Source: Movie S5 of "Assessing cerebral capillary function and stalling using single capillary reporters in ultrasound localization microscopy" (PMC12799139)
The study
The authors inject gas microbubbles into the blood of isoflurane-anaesthetised mice, image the brain by ultrafast ultrasound through intact skin and skull (about 1,000 compounded frames per second), and track single microbubbles to study flow in capillaries.

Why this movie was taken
It replays all tracks classified as passing through a single capillary, shifted in time so that they run together; it is not the original order of events. The exact alignment point is not stated. The animal is probably a baseline wild-type C57BL/6 mouse. The fixed grey-white background is a map of vessels built from accumulated tracks in one brain slice. Moving coloured dots are tracked microbubbles. Printed words give the apparent colour key for vessel type: red arteriole, orange-yellow capillary, blue venule. Types are assigned from the bubble's speed profile by a statistical model. Boxes 1 and 2 are enlarged in the numbered insets. Scale bars 2 mm (main) and 0.5 mm (insets). The clock reads 0.00 to 0.73 s in the frames supplied.

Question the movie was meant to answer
What paths do individual microbubbles take through the brain's small vessels, and how does their timing compare?

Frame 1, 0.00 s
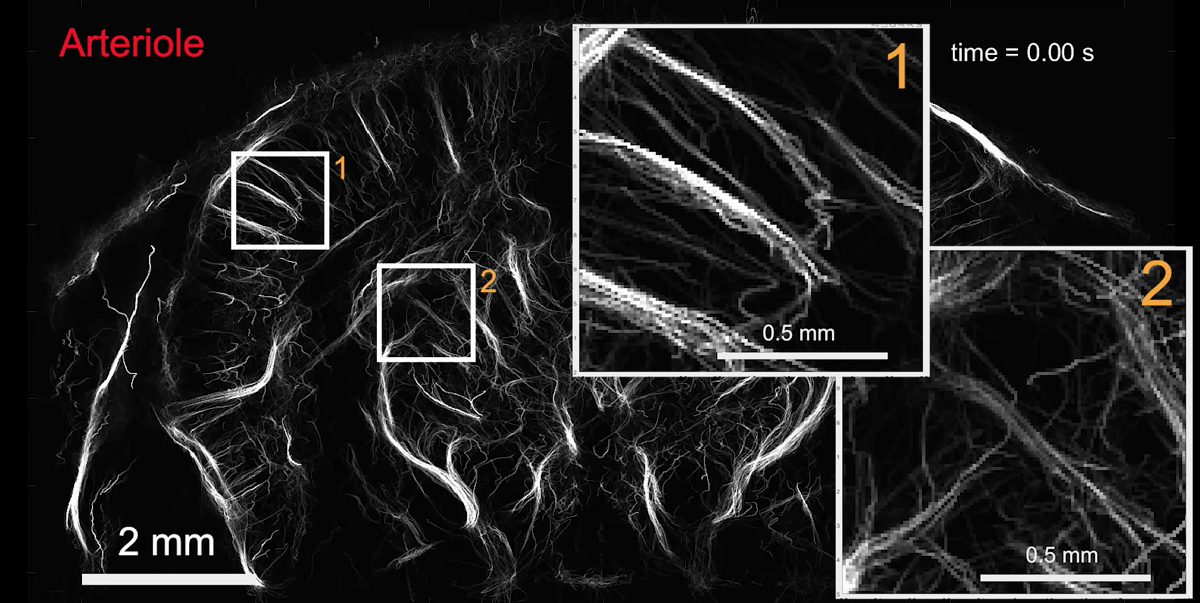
The mouse brain is fed by a branching tree: arteries on its surface and base send arterioles into the tissue, these divide into a capillary mesh, and venules collect the blood and carry it out. Arterioles, wrapped in contractile smooth muscle, set the supply. Capillaries, only about 5 µm wide and lined by thin endothelium with pericytes, pass red cells roughly in single file, so blood slows there and oxygen has time to diffuse to neurons. Isoflurane generally dilates cerebral vessels, so flow here may be higher than in an awake animal.

Injected microbubbles, about the size of red cells or smaller, stay inside the vessels and travel with the blood. A bubble should move fast in an arteriole, slow in a capillary and speed up again in a venule, and the model uses that speed profile to assign vessel type.

At 0.00 s no bubble is visible, only the accumulated map. In box 1, penetrating vessels run inward from the cortical surface and fray into finer branches; in box 2, deeper vessels, probably subcortical, cross a sparse web of thin paths. Bright trunks carried many tracked bubbles, while faint threads carried few. The "Arteriole" label suggests the replay opens on the supply side, with all passages aligned in time rather than truly simultaneous.

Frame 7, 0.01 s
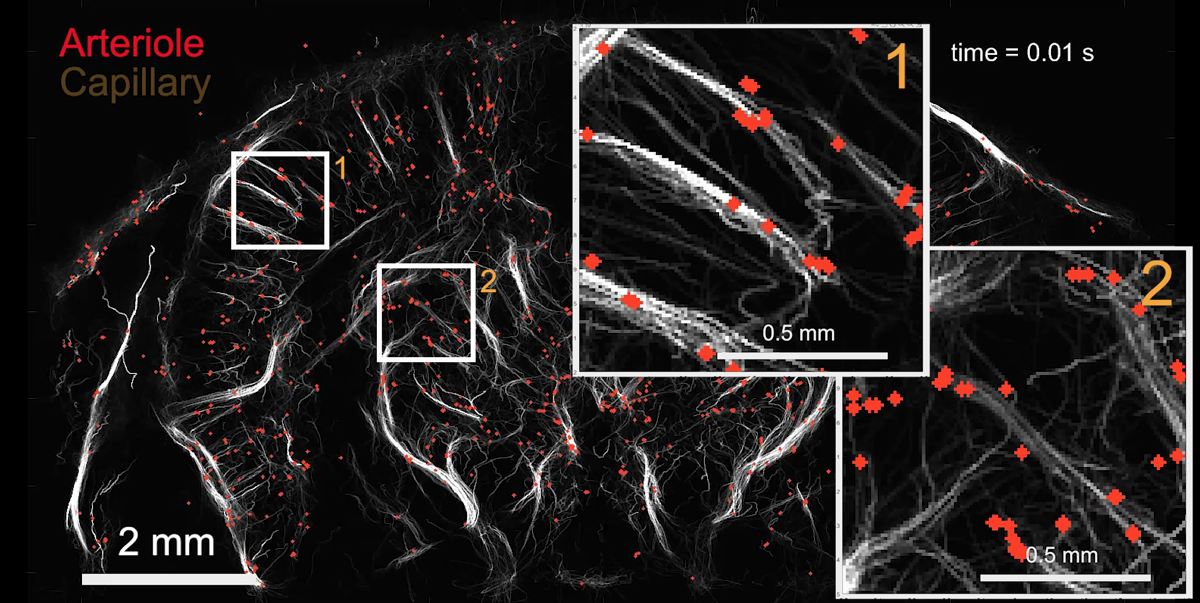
The tracked microbubbles now begin their passages on the supply side, all classed as arteriolar and spread through the cortex and deeper brain. Many lie on faint branches and few on the largest deep trunks, which fits a selection for bubbles bound for a capillary: their tracks probably begin in small arterioles close to the exchange bed.

Within about 0.01 s, their speeds already differ. In box 2, several bubbles advance along the oblique vessel and the bundle beside it, and another, below the oblique vessel, appears to travel nearly 0.2 mm, while others move only a few tens of micrometres or less. Differences in arteriolar diameter and driving pressure probably explain much of this, although movement through the slice thickness would be hidden. In box 1, some bubbles creep inward from the cortical surface, as expected in penetrating arterioles.

The capillary label is fading in, but no bubble is classed as capillary yet. Many bubbles appear at once, already moving, but their number then rises by about a fifth within this short interval. The tracks therefore do not all start together, and the replay is probably aligned at some later landmark.

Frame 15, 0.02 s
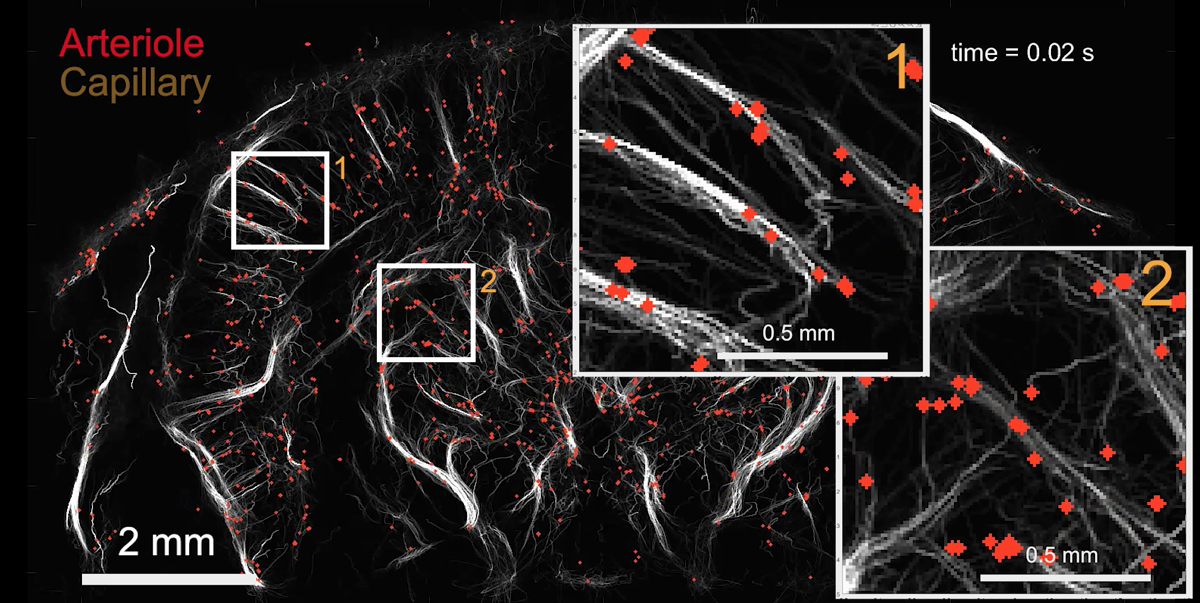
Blood is still carrying the microbubbles through feeding arterioles, and none is yet classed as capillary. In box 2, a stream of bubbles moves toward the head of the oblique vessel while others run down it. The leaders of the stream and the pair on the vessel cover about 0.16–0.19 mm in about 0.01 s, roughly 20 mm/s. Nearby bubbles advance only about 0.04–0.08 mm, and in box 1 those on the penetrating vessels mostly continue inward by similar steps, typically near 7 mm/s. Even these are faster than the roughly 1 mm/s measured on average in mouse cortical capillaries (PMC10362155), so the main slowdown probably lies downstream.

Neighbours also part ways. A cluster near the top of box 2 spreads out as one bubble pulls ahead, probably because it travelled nearer the vessel's centre or at a different cardiac phase. One bubble crosses the sparse web against the oblique stream, consistent with a separate feeder. Because these passages were recorded at different times, clustering does not mean bubbles crowd the lumen together.

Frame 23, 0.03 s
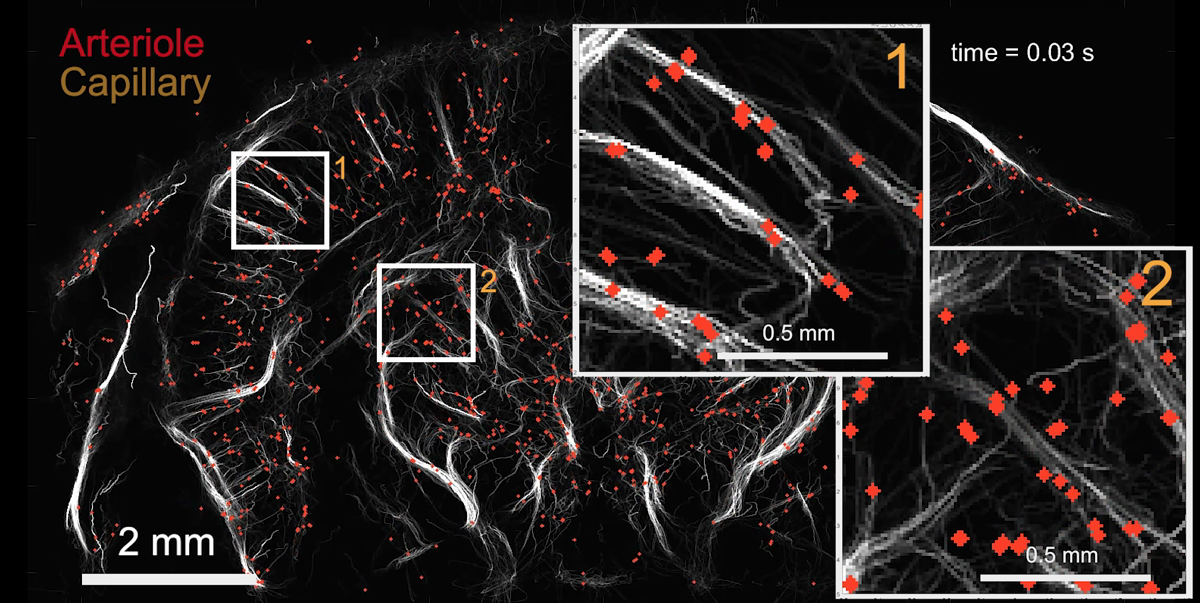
The feeding arterioles are still delivering microbubbles, all still classed as arteriolar, and they are sharing them out among finer branches. In box 2, a tight pair drifts off the oblique vessel into the faint web beside it, covering about 0.1 mm; it is probably entering a side branch, or a separate vessel crossing at another depth. Just beyond, one bubble creeps down the oblique path by about 0.05 mm while another approaches it from the opposite direction, so two closely spaced vessels probably carry opposing flow.

In box 1, two bubbles on the lower penetrating trunk run inward nearly 0.3 mm, close to 30 mm/s, and pass a third that moves only about 0.04 mm. So fast a stream fits a penetrating arteriole, with the slow bubble probably in a smaller vessel over the same trunk. Several near the inner end of the middle vessel barely move. They may be slowing where the arteriole divides, or turning through the slice thickness.

More bubbles have joined, some mid-tissue. This again shows that tracks do not start together; a later landmark, such as capillary entry, is plausible for the alignment.

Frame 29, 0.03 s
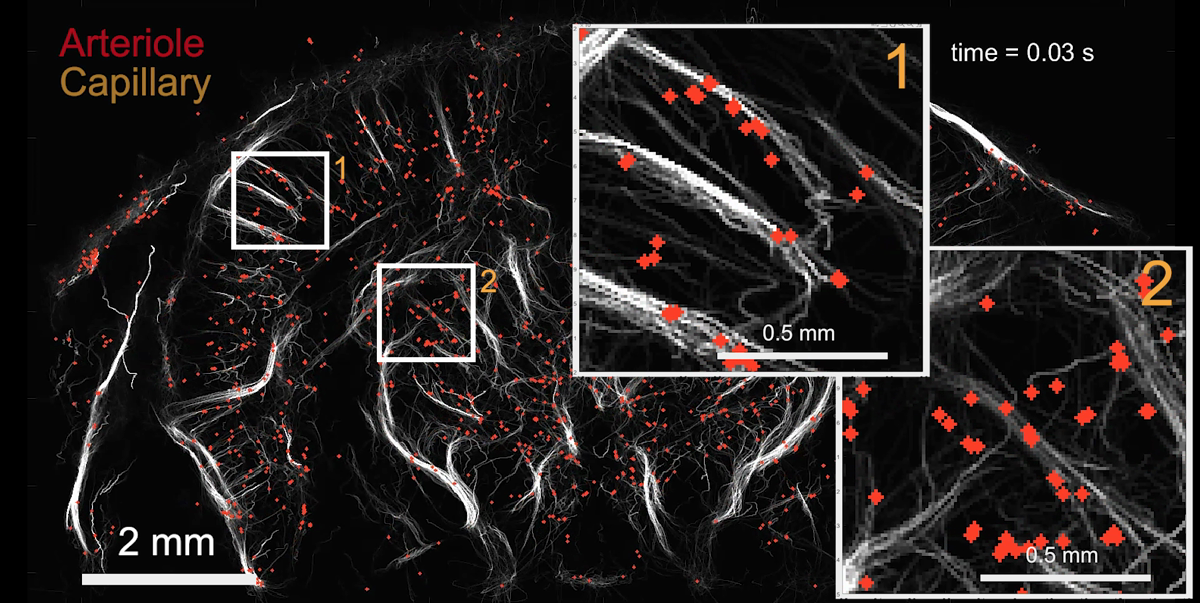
The feeding arterioles keep delivering microbubbles at unequal speeds, and none is yet classed as capillary. In box 2, two bubbles from the faint web run onto the oblique vessel's path, covering about 0.14 and 0.22 mm in no more than 0.01 s, while a tight pair ahead of them advances about 0.14 mm. Three bubbles just alongside creep only about 0.03–0.05 mm, probably in a narrower branch or one turning through the slice. Arterioles mostly divide rather than merge, so this convergence may be separate feeders overlapping in depth, although a true connection is possible.

The pair that left the oblique vessel moves another 0.1 mm away, supporting a side branch or crossing vessel. In box 1, bubbles on the upper penetrating vessel travel inward, the outer ones by about 0.1 mm and the deepest by only 0.03 mm. Flow probably slows as it is divided among branches, before reaching the capillaries.

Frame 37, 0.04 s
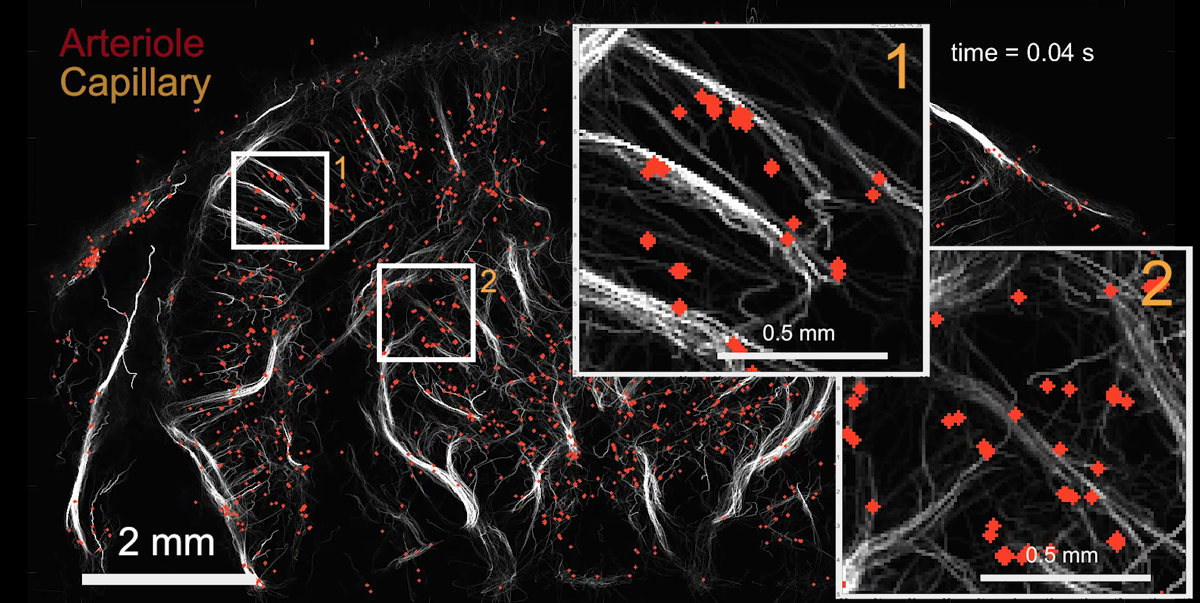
The arterioles still carry microbubbles at very different speeds, and none is yet classed as capillary. In box 2, the two bubbles that joined the oblique vessel keep following its path for about 0.14 and 0.20 mm in roughly 0.01 s, so this route is not yet slowing them. That fits a shared channel better than a brief crossing, though parallel vessels at different depths could look the same. The bubbles just alongside advance only about 0.03–0.05 mm.

The pair that left the oblique vessel now meets bubbles arriving from two other directions beside the neighbouring bundle. Because these passages were recorded at different times, this probably means overlapping routes, or several routes turning through the slice, rather than blood streams merging.

In box 1, a bubble on the middle penetrating vessel moves inward about 0.09 mm, while those near its inner end creep. This repeated contrast supports slowing as arterioles divide, but motion through the slice remains possible.

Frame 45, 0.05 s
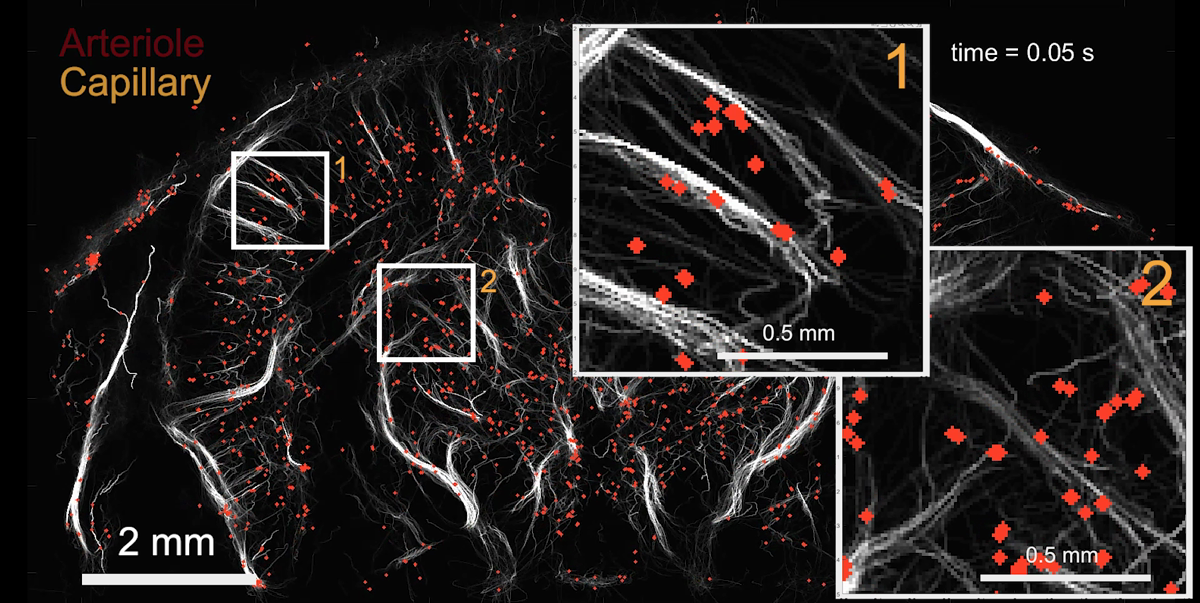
The bubbles are still in the arteriolar supply, but they now leave shared routes for separate branches, as blood does when it is distributed toward the capillary mesh. In box 2, two bubbles move sideways off the oblique vessel into the faint web, by about 0.1 and 0.13 mm, while another follows the vessel for 0.1 mm. The group beside the neighbouring bundle fans out in different directions, which supports overlapping routes rather than one stream.

In box 1, a cluster on the middle penetrating vessel spreads along it: one bubble runs inward nearly 0.2 mm while its companions cover only 0.05–0.07 mm, and those near the inner end barely move. A few nearby bubbles drift back toward the surface by about 0.05 mm, so arteriolar flow here is not uniformly inward; side branches probably turn back.

No bubble is yet classed as capillary, whatever its speed, and the arteriole label is fading. This favours alignment at capillary entry.

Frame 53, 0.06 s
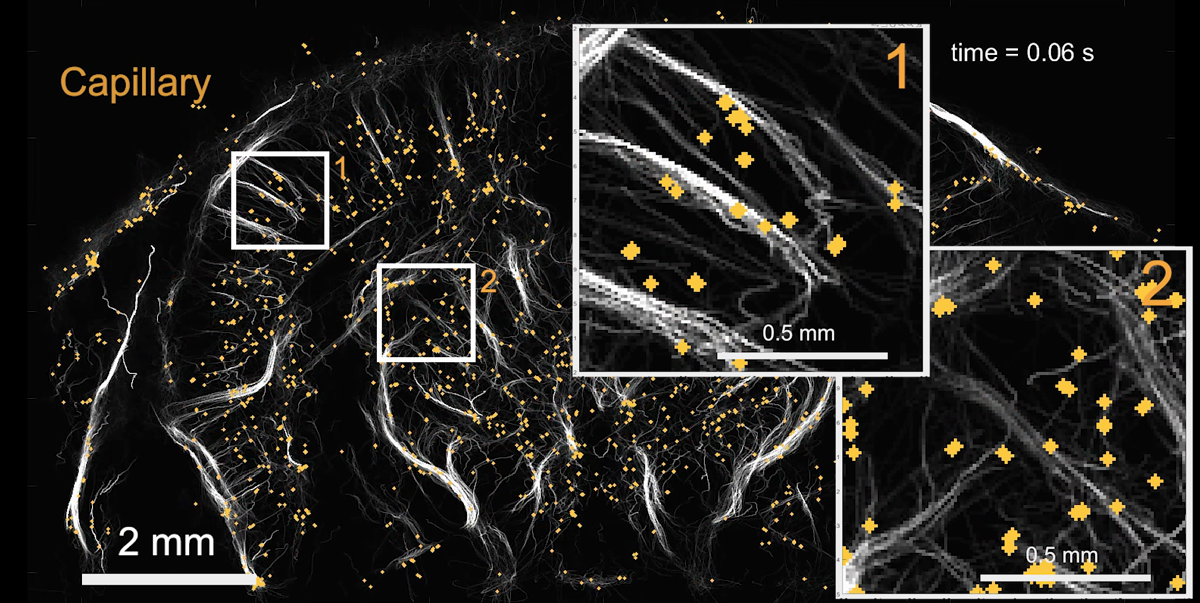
The microbubbles now pass from supply to exchange: every visible one is reclassified as capillary in the same step, which strongly supports alignment at capillary entry. The shared moment was imposed by the replay; the brain did not synchronise its flow.

Around this switch, blood carries many bubbles more slowly. In box 2, those near the oblique vessel mostly move only about 0.03–0.05 mm in roughly 0.01 s, and several make shorter steps later in the interval. Capillaries provide a larger total cross-section, so blood moves more slowly in each and oxygen has longer to diffuse out. Because speed also sets the class, slowing is not independent proof of capillary entry.

In box 1, one bubble still advances about 0.07 mm along the middle penetrating vessel, while others spread in different directions. Capillary-class bubbles lying over thick trunks probably occupy small vessels above or below them in the slice.

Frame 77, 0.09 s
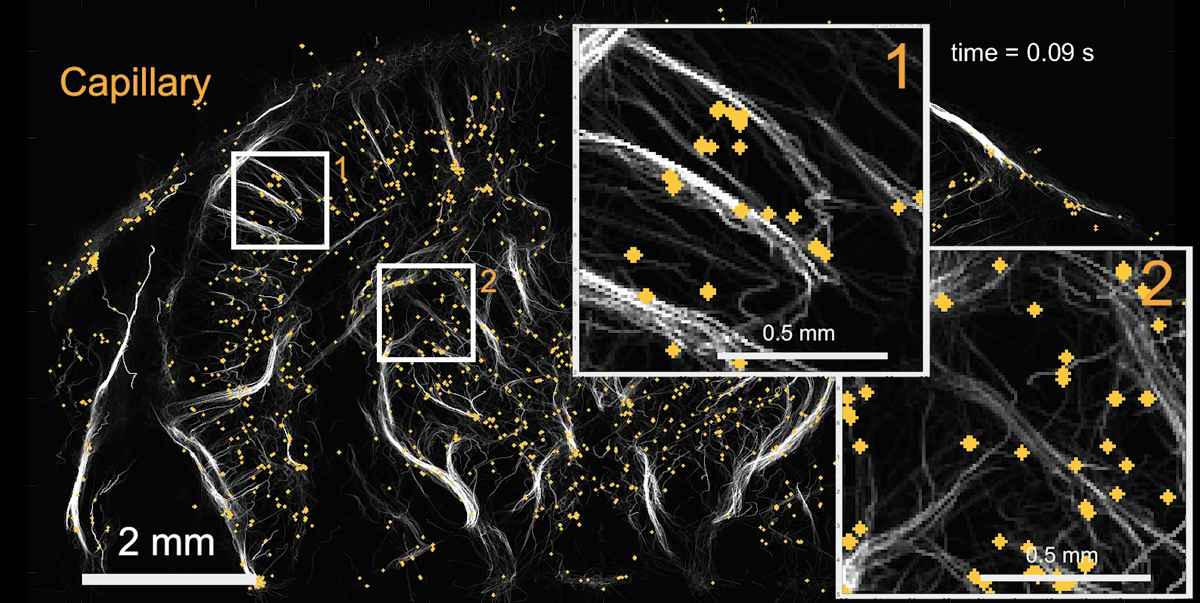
The microbubbles now move at capillary pace, each following its own route through the exchange mesh, and all keep the capillary class. In box 2, most advance about 0.01–0.06 mm in roughly 0.03 s, or 0.3–2 mm/s. That is close to the red-cell speeds reported in mouse brain capillaries and about tenfold below the fastest arteriolar steps earlier. The quickest, on the oblique vessel's path, covers about 0.09 mm (3 mm/s) and may be in a short, high-flow capillary near the arteriole.

Below the oblique vessel, two bubbles that start together separate to about 0.08 mm, as expected where capillaries branch or overlap in depth. In box 1, directions are similarly mixed: two move 0.04 mm apart from each other, while one near the inner end of the middle vessel turns back toward the surface. This suits a looping mesh better than parallel trunks.

A few barely move, but 0.03 s is too short to distinguish a stall from slow flow or movement through the slice.

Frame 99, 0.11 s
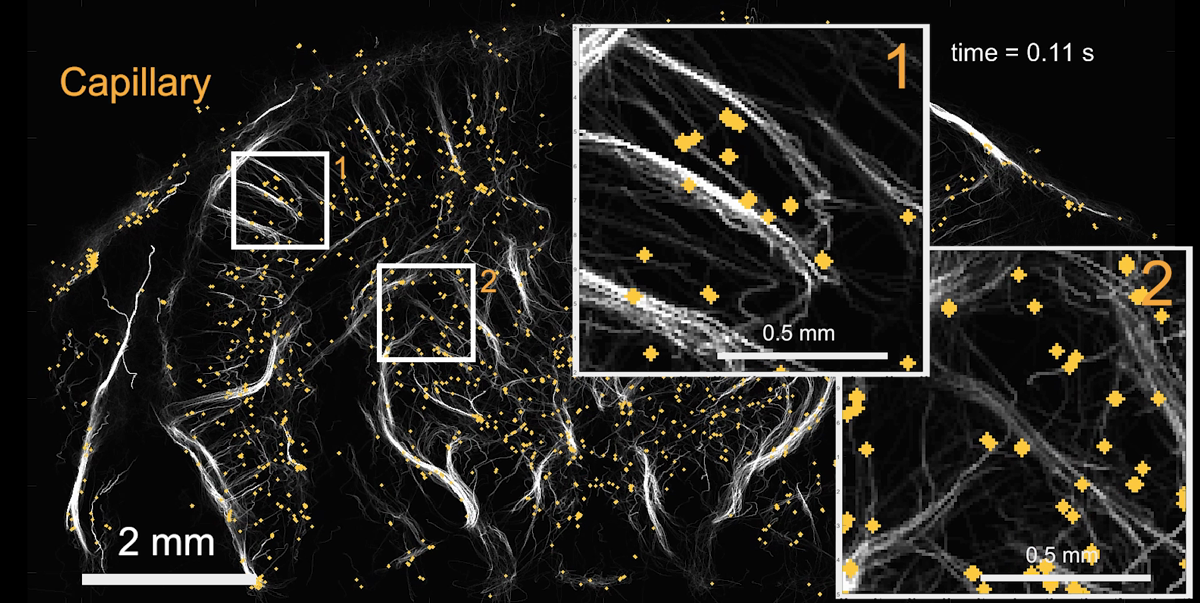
The microbubbles are still crossing the capillary mesh, and none has yet been classed as venular about 0.05 s after the switch. At 1–2 mm/s a bubble covers only 0.05–0.1 mm in that time, so many are probably still within their first capillary segments.

Speeds differ widely between neighbours. In box 2, the quicker bubbles travel about 0.05–0.07 mm in roughly 0.02 s (near 3 mm/s). One near the top curves along for most of the interval, then nearly halts. At least three others shift by no more than about 0.01 mm, close to the tracking jitter. Capillary resistance varies with diameter, path length and the red cells inside, which probably explains much of this spread, but slow flow, a brief pause or movement through the slice would look alike.

Below the oblique vessel, a tight pair leaves in the same general direction but unequally (about 0.07 and 0.04 mm). In box 1, one bubble moves about 0.07 mm back toward the surface, again fitting a mesh with many directions.

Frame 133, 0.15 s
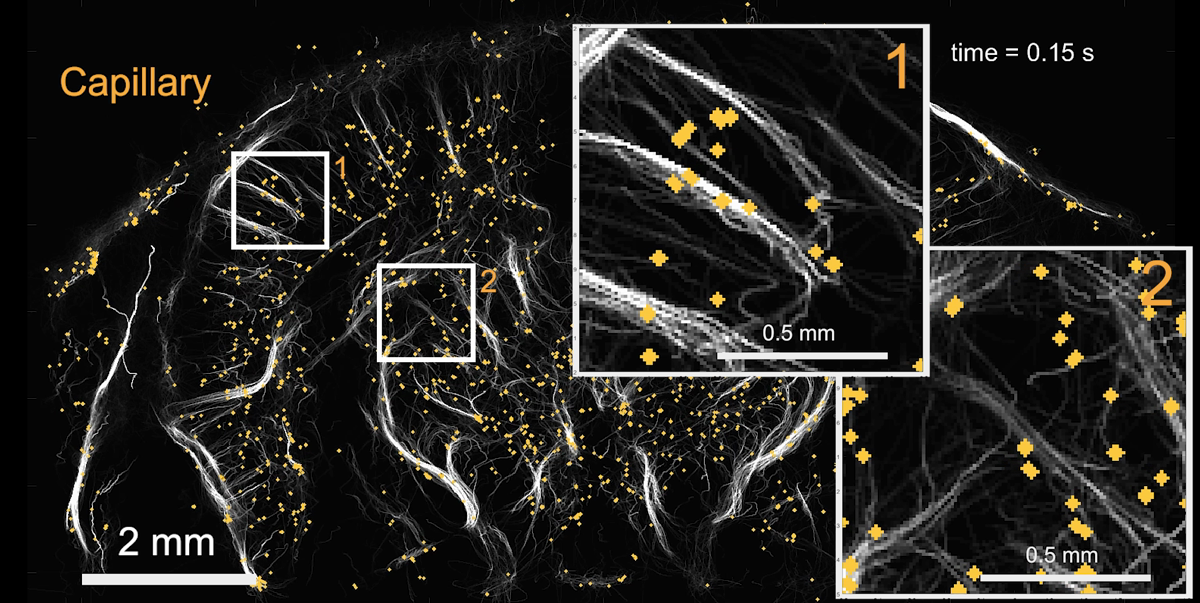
Capillary blood now moves unevenly in time as well as between vessels: some microbubbles hesitate and then go on. In box 2, one beside the oblique vessel holds still for about 0.01 s, then drifts away by 0.065 mm. Another, in the upper part, creeps, speeds up to cover most of its 0.1 mm, then nearly halts. Passing red cells, branch points or narrow segments could interrupt flow this briefly, but a path turning through the slice would look the same.

The sharpest contrast is near the oblique vessel's midpoint, where one bubble covers about 0.15 mm in 0.04 s (roughly 4 mm/s), passing another that shifts less than 0.02 mm. They probably occupy different vessels, and may have been recorded at different times. The near-stationary one could be a brief stall, though this is still too short to tell.

In box 1, two bubbles along the middle vessel head back toward the surface while a neighbour moves inward at a steady 1.5–2 mm/s. None is yet venular.

